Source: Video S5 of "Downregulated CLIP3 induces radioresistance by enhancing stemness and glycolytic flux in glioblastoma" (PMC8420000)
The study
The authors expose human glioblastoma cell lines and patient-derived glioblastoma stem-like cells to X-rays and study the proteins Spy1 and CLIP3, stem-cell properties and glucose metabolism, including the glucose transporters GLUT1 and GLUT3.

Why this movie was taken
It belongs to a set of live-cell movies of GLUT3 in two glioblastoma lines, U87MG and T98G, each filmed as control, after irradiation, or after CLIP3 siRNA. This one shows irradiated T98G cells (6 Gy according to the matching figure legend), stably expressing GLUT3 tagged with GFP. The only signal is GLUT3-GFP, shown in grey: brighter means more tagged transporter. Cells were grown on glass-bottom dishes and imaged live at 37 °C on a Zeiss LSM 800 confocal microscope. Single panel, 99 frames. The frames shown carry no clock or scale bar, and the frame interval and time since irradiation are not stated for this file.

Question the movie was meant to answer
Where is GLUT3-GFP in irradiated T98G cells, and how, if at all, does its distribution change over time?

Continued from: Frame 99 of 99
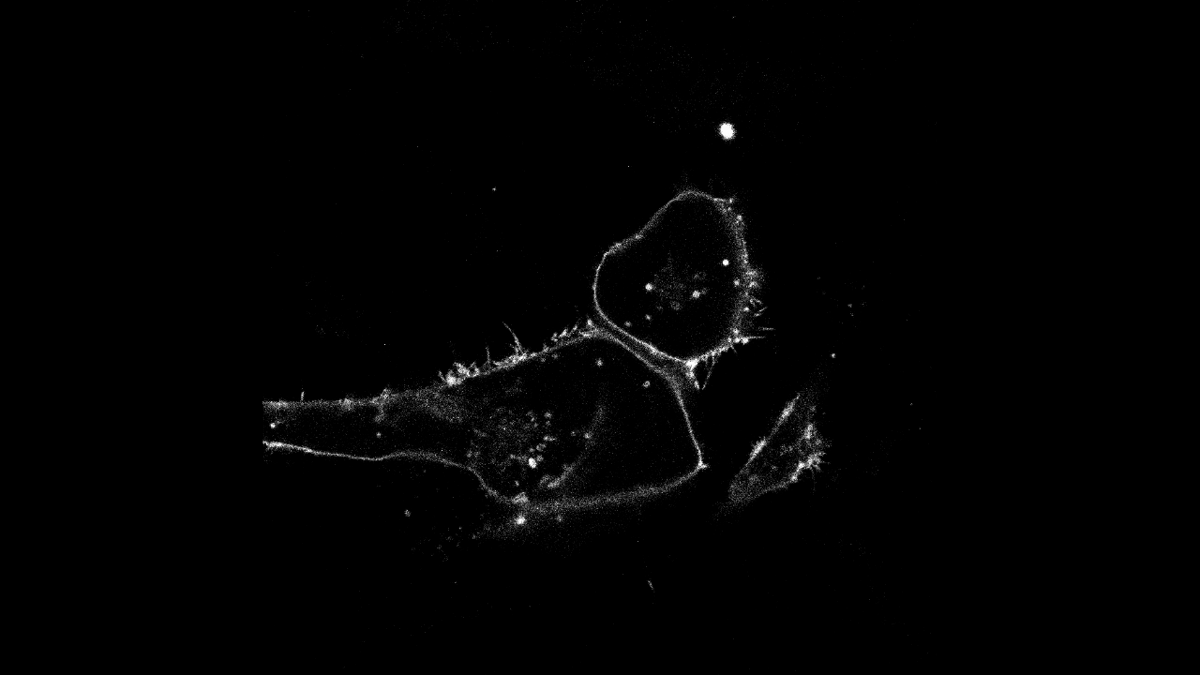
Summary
GLUT3 imports glucose only at the plasma membrane, so its surface pool depends on delivery, endocytosis, recycling and degradation. Throughout the movie, the two main T98G cells keep GLUT3 in a continuous rim and in internal puncta, probably endosomes, lysosomes or Golgi-derived carriers. In neurons, part of internal GLUT3 lies in Rab11 recycling endosomes, and Rab11 activity affects its surface level (PMC4297405).

Single carriers move in runs and pauses, probably motor-driven. In the rounder cell, one goes from the chain to the contact membrane (frames 5–9), stays there as a compact bump, then leaves (frames 42–44) and returns to the chain by about frame 51. Another steps out to the free rim (frames 28–42) and stays near it. In the elongated cell, a punctum waits under the free edge until about frame 40, travels to the contact by frame 65 and disappears by frame 68; a similar one reappears there at frame 73 and moves inward (frames 75–85). In its narrow arm, one punctum moves outward (frames 79–97) and another moves inward (frames 87–91). The clustered compartments mostly jostle.

Filopodia and ruffles turn over throughout, probably by actin remodelling, and carry surface GLUT3 with them. One spike grows to the dim neighbour (about frames 32–64) and then retracts. Focus changes explain much of the repeated brightening and fading of diffuse signal, and an overall loss of about a fifth of the signal, from rim and interior alike, is probably bleaching.

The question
The movie answers this partly. Where GLUT3-GFP sits is clear: in irradiated T98G cells it occupies the plasma membrane, including protrusions and both sides of the contact, plus internal compartments. Individual compartments change position, but the balance does not. The rounder cell's internal share was about 19% in the first 20 frames and 20% in the last 20, and the elongated cell's cluster kept a constant ratio to its rim. This is one optical section, so a modest shift could be missed. No fusion or budding is resolved. The T98G control movie also shows a strong rim with spikes, so surface GLUT3 is not peculiar to irradiation. Its two cells show fewer and dimmer internal puncta relative to the rim, but with two cells per movie and unknown depth, expression and display settings, that cannot be credited to irradiation. CLIP3's role cannot be judged from this movie.

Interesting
First, carriers can reach the membrane, stay and leave without visibly unloading: from frame 9 to 42 in the rounder cell, and probably from frame 65 to 75 in the elongated cell. The neighbouring membrane at the elongated cell's site did not brighten when the carrier vanished. This suggests docking and release, perhaps a control point for surface GLUT3. I am confident of the first round trip, and less so of identity across the gap in the second. Faster volumetric imaging with a pH-sensitive tag exposed outside the cell, plus microtubule disruption, would test this.

Second, some clustered compartments look like tiny rings from the first frames, and a wider one appears around frames 62–68. This suggests GLUT3 in the limiting membrane of enlarged endosomes or lysosomes, perhaps fusing or swelling. Confidence is moderate, because the rings are near the resolution limit. Rab5, Rab7, Rab11 and LAMP1 markers with super-resolution imaging would identify them, with untagged GLUT3 checking for overexpression effects.

Third, the elongated cell's free edge becomes spikier late on: GLUT3 signal just outside it rises about 2.5-fold from frames 61–70 to 91–99, while the opposite edge stays mostly smooth. This could reflect polarised actin activity. The pattern is clear here, but its cause is uncertain and focal height may contribute. Actin and general membrane markers in z-stacks, with Arp2/3 or formin inhibitors, would test it.

